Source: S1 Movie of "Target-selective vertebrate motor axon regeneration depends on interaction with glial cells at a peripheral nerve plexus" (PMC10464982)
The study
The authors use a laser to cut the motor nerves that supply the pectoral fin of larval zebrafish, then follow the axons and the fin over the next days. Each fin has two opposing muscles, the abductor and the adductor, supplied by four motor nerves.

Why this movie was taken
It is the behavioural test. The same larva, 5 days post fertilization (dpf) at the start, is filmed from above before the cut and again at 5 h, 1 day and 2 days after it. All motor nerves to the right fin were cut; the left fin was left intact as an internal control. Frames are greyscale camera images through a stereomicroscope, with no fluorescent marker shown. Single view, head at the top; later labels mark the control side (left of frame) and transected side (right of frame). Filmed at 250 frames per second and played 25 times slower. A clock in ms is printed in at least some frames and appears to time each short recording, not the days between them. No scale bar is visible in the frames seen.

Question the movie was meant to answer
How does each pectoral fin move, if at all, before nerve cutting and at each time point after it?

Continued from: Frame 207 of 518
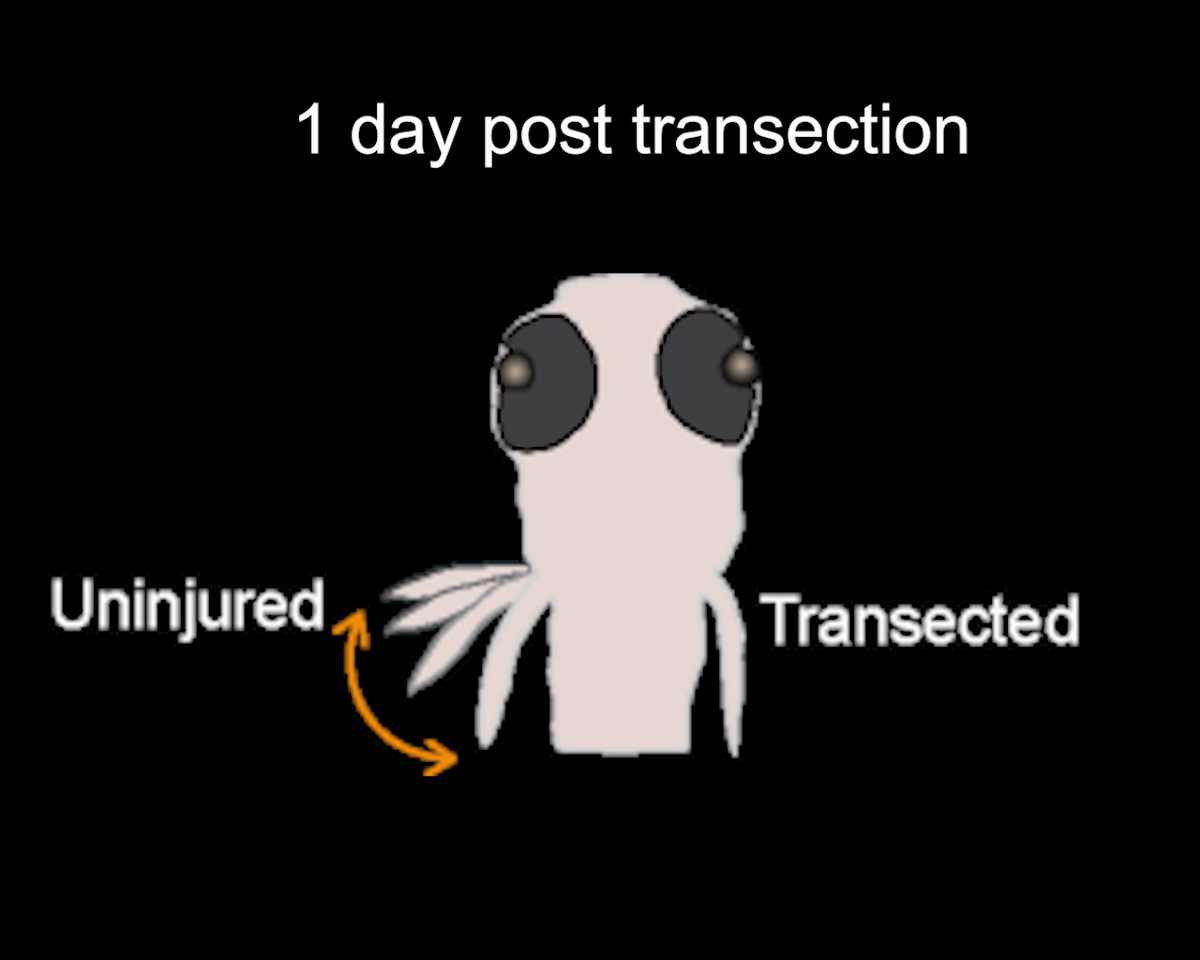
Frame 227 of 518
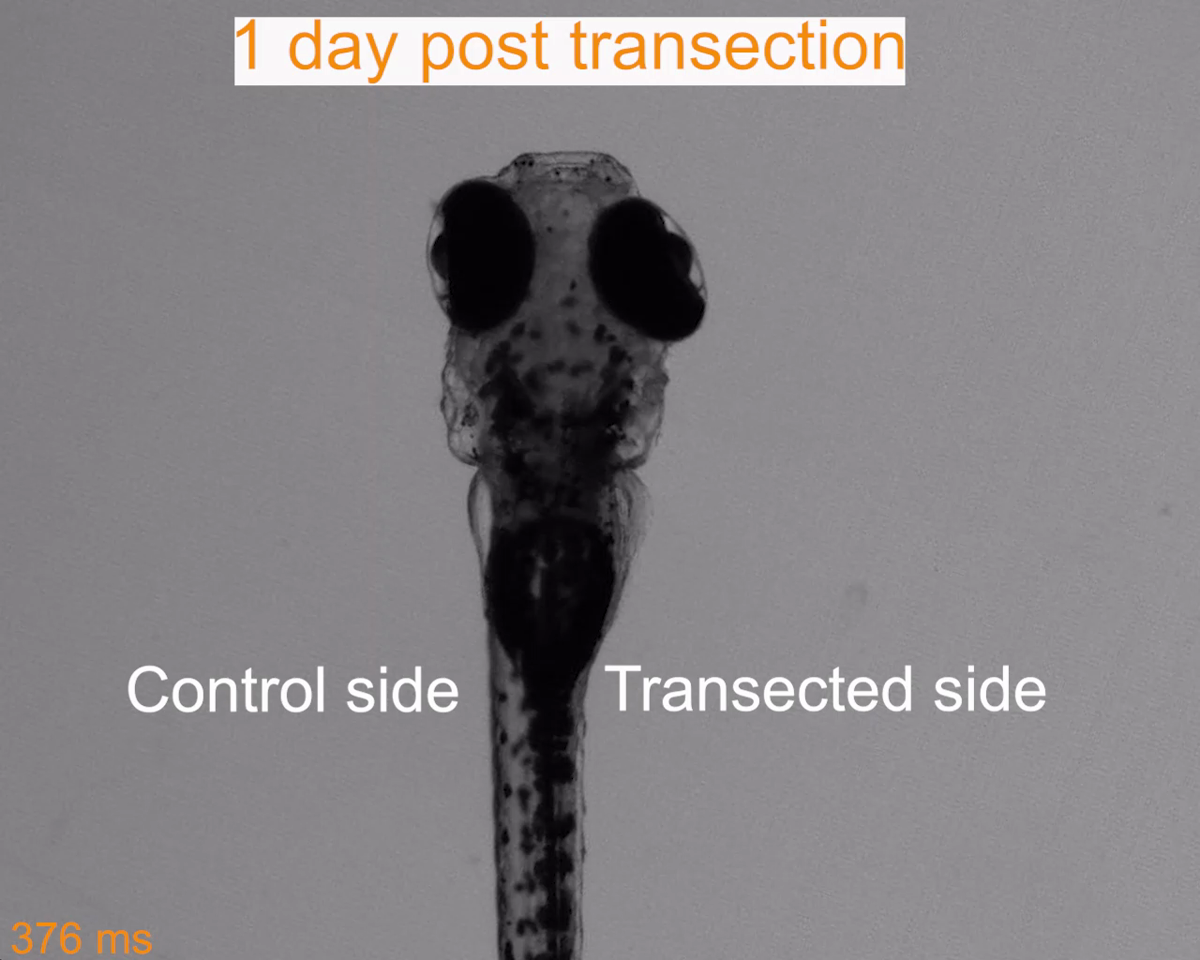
One day after the cut, the larva holds both pectoral fins folded along a straight trunk, so this first live view catches either a pause or one instant of a beat and does not yet test for paralysis. The intact left fin is a narrow blade that bows away from the body at its base while its tip stays by the trunk. At 5 hours that shape came just before an outstroke, so the abductor may be starting to pull, although a resting fin could look similar.

The transected right fin lies against the swim bladder region as a broader, fainter sheet. It probably shows more of its face because the blade is twisted or the larva is slightly rolled, so the difference need not mean muscle activity. The blade looks intact, with no obvious wasting, but muscle condition and regrowing axons cannot be seen here. The useful evidence will be whether the right fin opens while the left beats.

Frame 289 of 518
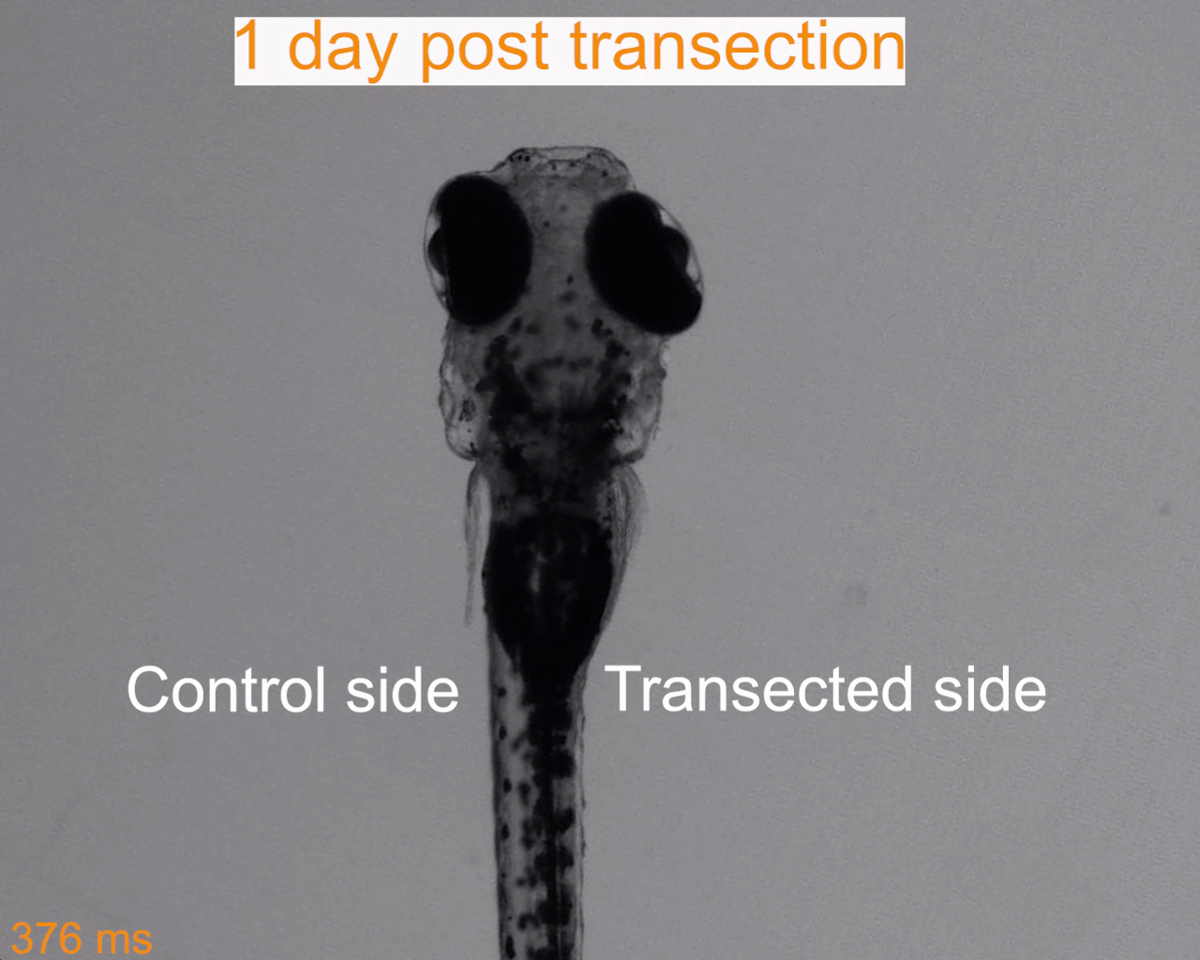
One day after the cut, the larva still beats only its intact left fin, so the right fin muscles apparently receive no effective drive. The left fin first makes a half-sized opening, bowing at its base and folding again without sweeping out. It then swings out fully, returns, makes a second, slightly smaller full stroke and ends nearly parallel to the trunk. The right fin stays folded against the swim bladder region in every image, including each time the left is retracted and an intact partner would be expected out. The bowed left fin in the last note now looks like the start of that small opening.

The left fin's successive openings peak about 44 and 32 ms apart, at 4 ms per camera image, bracketing the roughly 40 ms beat seen before the cut. Its continued rhythm shows that central drive does not need movement of the right fin.

In other larvae filmed in this study, regrowing axons branch over both fin muscles by about 25 hours. Right axons may therefore already touch muscle here, without enough acetylcholine-releasing synapses to move the blade. Direct muscle damage remains possible.

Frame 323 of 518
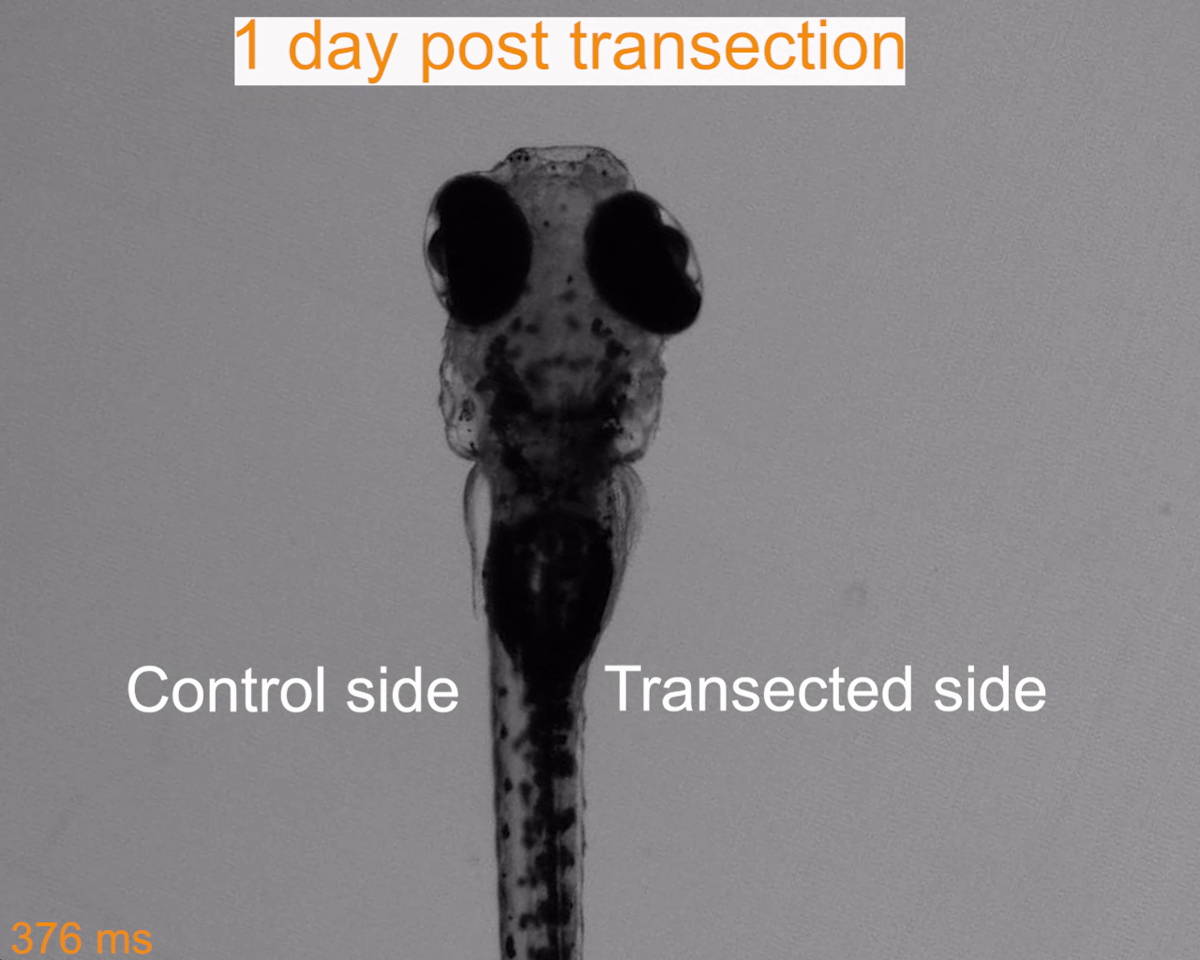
The larva's fin circuit drives one more, weaker stroke of the intact left fin and then pauses, while the transected right fin stays folded throughout. The left blade bows near its base, curls away from the trunk with its tip lagging, and is back beside the body about 12 ms later at 4 ms per camera image. Its excursion is about half that of the largest stroke in this recording, and the strokes have shrunk one after another, so abductor drive has probably been fading rather than stopping abruptly.

The left fin then stays close to the trunk for about 40 ms, roughly one whole beat, with no new opening. Its slight bow is steady over the last several images, so it is the resting shape rather than a new stroke.

The right fin's failure to open as the left returned supports continued paralysis at 1 day. Its folded posture during the pause adds little, since intact fins also rest there.

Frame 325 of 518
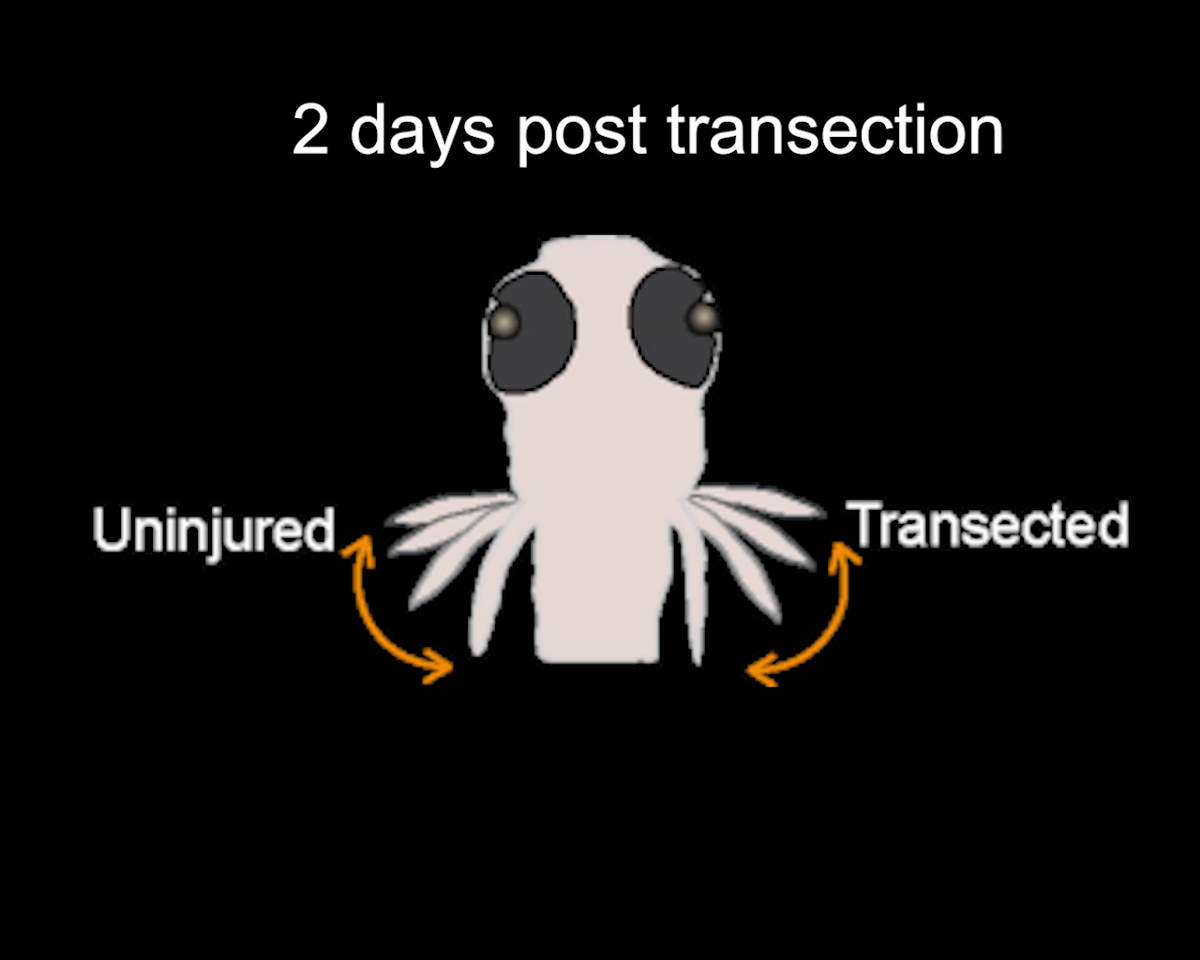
The recording jumps to 2 days after the cut, when the larva is about 7 dpf, but this card is again a drawing. Unlike the earlier cards, it depicts both fins sweeping through similar arcs, so it claims that the right fin has recovered without yet showing it. The last live view, at 1 day, ended with both real fins close to the trunk.

If the claim holds, the unseen day was probably spent mainly on reconnection. In the trunk of other larvae, cut motor axons have crossed the gap by 24 hours and regain their branches by 48 (PMC7957880), so the late steps here would be branching over the muscle and rebuilding acetylcholine-releasing synapses. Motion alone would need only some working connections. Coordinated beating asks more, because abductor and adductor axons must largely reach muscles suited to their firing phase, or the two muscles would pull against each other.

The live test is whether the right fin opens widely, folds fully and again alternates with the left. Such recovery would also argue against lasting laser damage to the muscle.

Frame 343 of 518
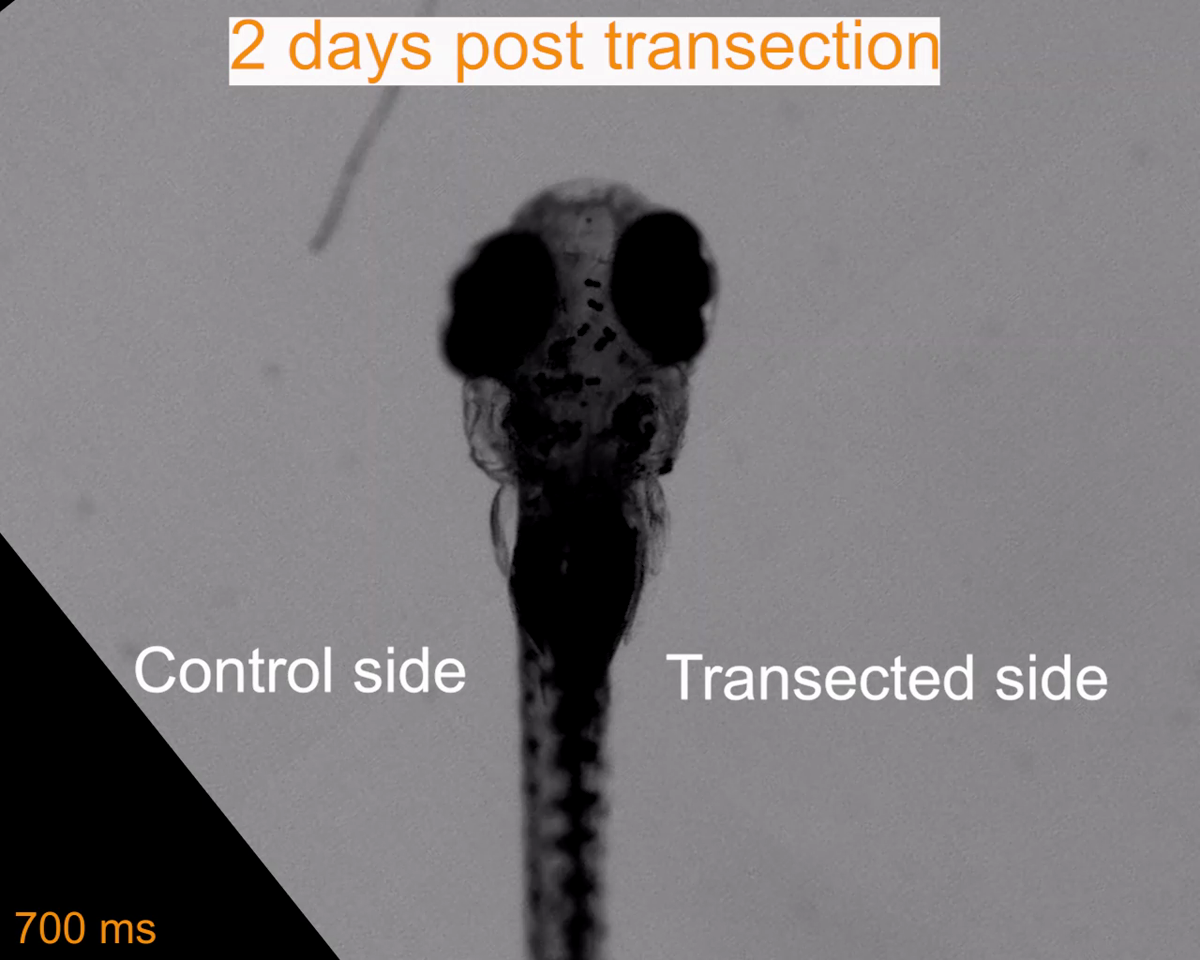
Two days after the cut, the larva holds both pectoral fins beside a straight trunk, so this first live view does not yet show the recovery claimed by the drawing. The intact left blade bows away at its base with its tip back at the trunk, a shape that preceded an outstroke in the earlier recordings but also resembles rest. The transected right fin lies against the swim bladder region as a broader, fainter sheet, much as it did at 1 day. That difference in outline could come from blade twist or a slight body roll.

Folding cannot separate a paralysed right fin from a reconnected one that is between strokes, because intact fins also rest here. The muscles have been without nerve input for up to two days, but they probably keep acetylcholine receptors that regrown axon endings could use. An active outstroke of the right fin would be the first evidence of returning motor drive.

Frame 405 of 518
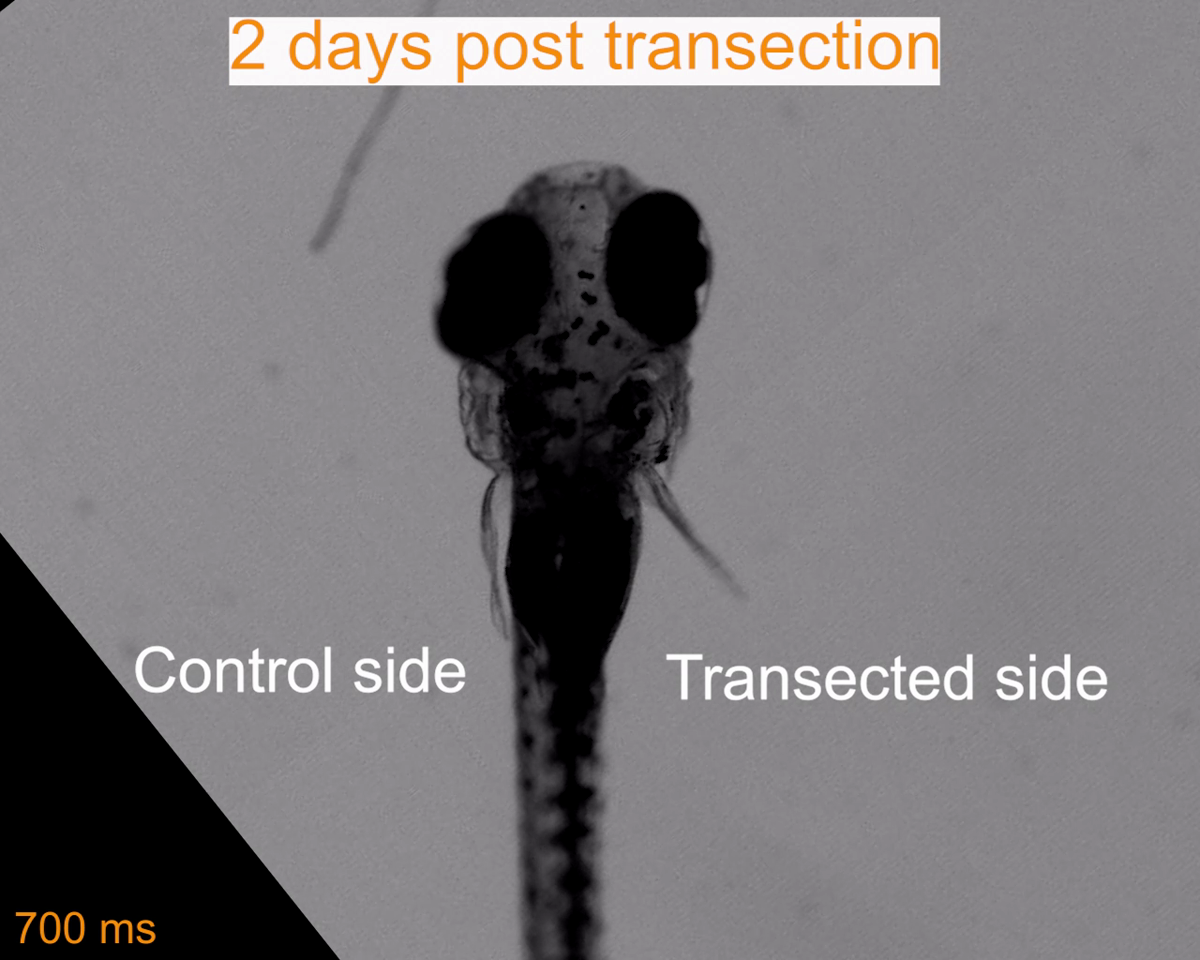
Two days after the cut, the transected right fin beats again, so central commands are reaching its muscles. After a short rest, the left fin swings out alone. As it returns, the right fin bows with its tip trailing and opens widely. It then closes only partway while the left opens a second time, so both fins stand out together, and reopens to its widest as the left folds. That last stroke reaches about 45 degrees, as wide as before the cut. The trunk stays straight as the larva creeps forward, so body bending or passive flow is unlikely to explain these strokes. Regrown axons have probably rebuilt acetylcholine-releasing synapses, at least on the abductor, which argues against lasting muscle damage.

Timing is looser than before the cut. At 4 ms per camera image, the left openings come about 48 ms apart and the right ones about 32 ms. The right follows the left by about 28 ms, then by only about 12. Before the cut, the right fin was beside the trunk when the left was fully out. The incomplete closure could mean weak adductor drive, although intact larvae also often open both fins together at the start of a bout (PMC4097112).

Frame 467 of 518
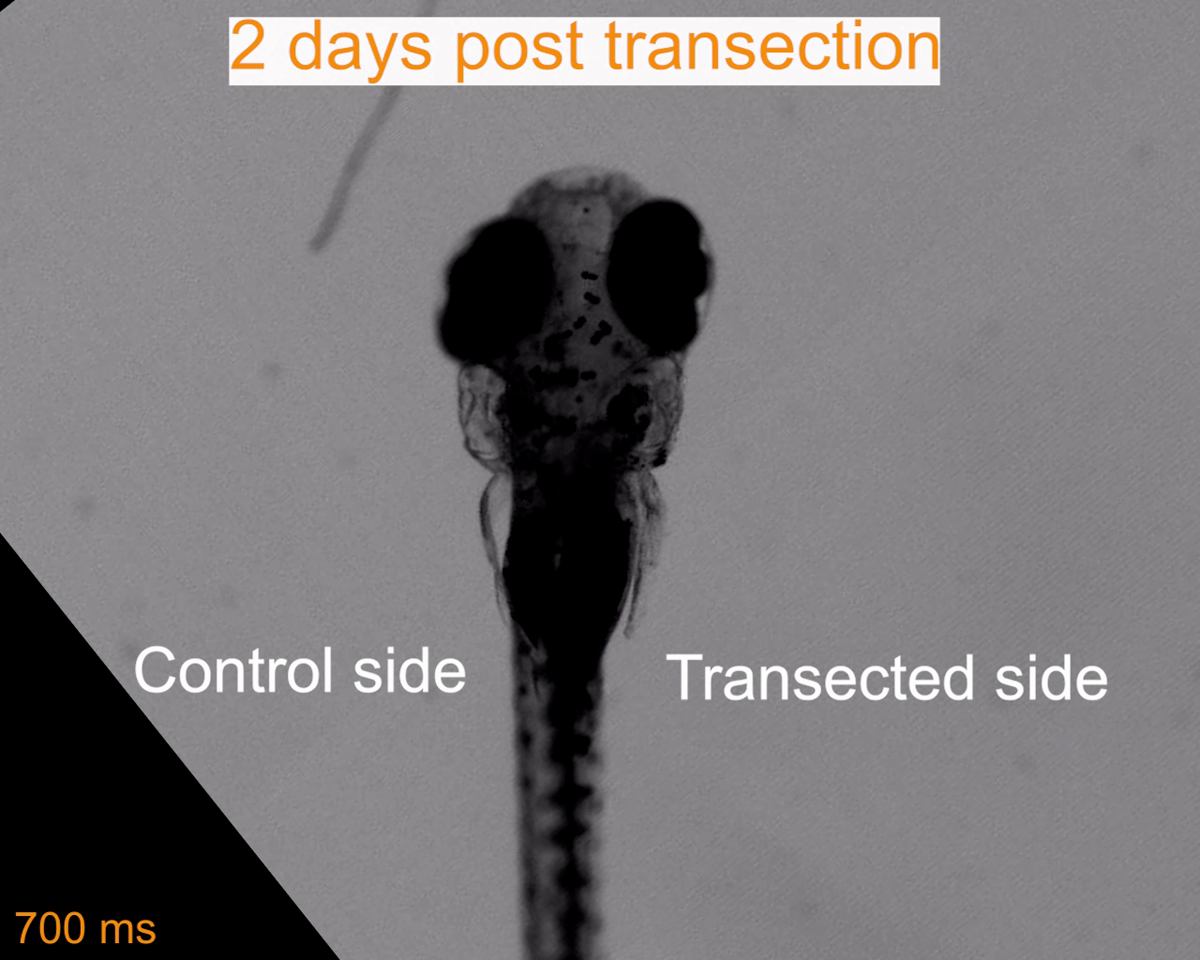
The larva's bout of wide beats fades, and the reconnected right fin completes the full return that was missing from the last note. From far out it closes most of the angle within about 12 ms and lies against the trunk by about 20 ms, at 4 ms per camera image, a speed comparable to its return before the cut. This makes regained adductor drive more likely but does not prove it, because the paralysed fin also rested folded, so elastic recoil and drag could bring the blade in.

About 56 ms after this interval's start the right fin opens again, but only to about a fifth of its widest excursion, and folds within about 16 ms. The intact left fin answers some 28 ms later with an even slighter bow, well short of a stroke. The two sides thus seem to make one faint alternating pair, so central drive has probably weakened on both sides rather than stopped. The small right opening need not mean poor connections, because the uncut side is weaker still.

Both fins then rest with the trunk straight and nearly still. The right fin's stillness fits rest, as at the 1-day pause, rather than renewed paralysis.

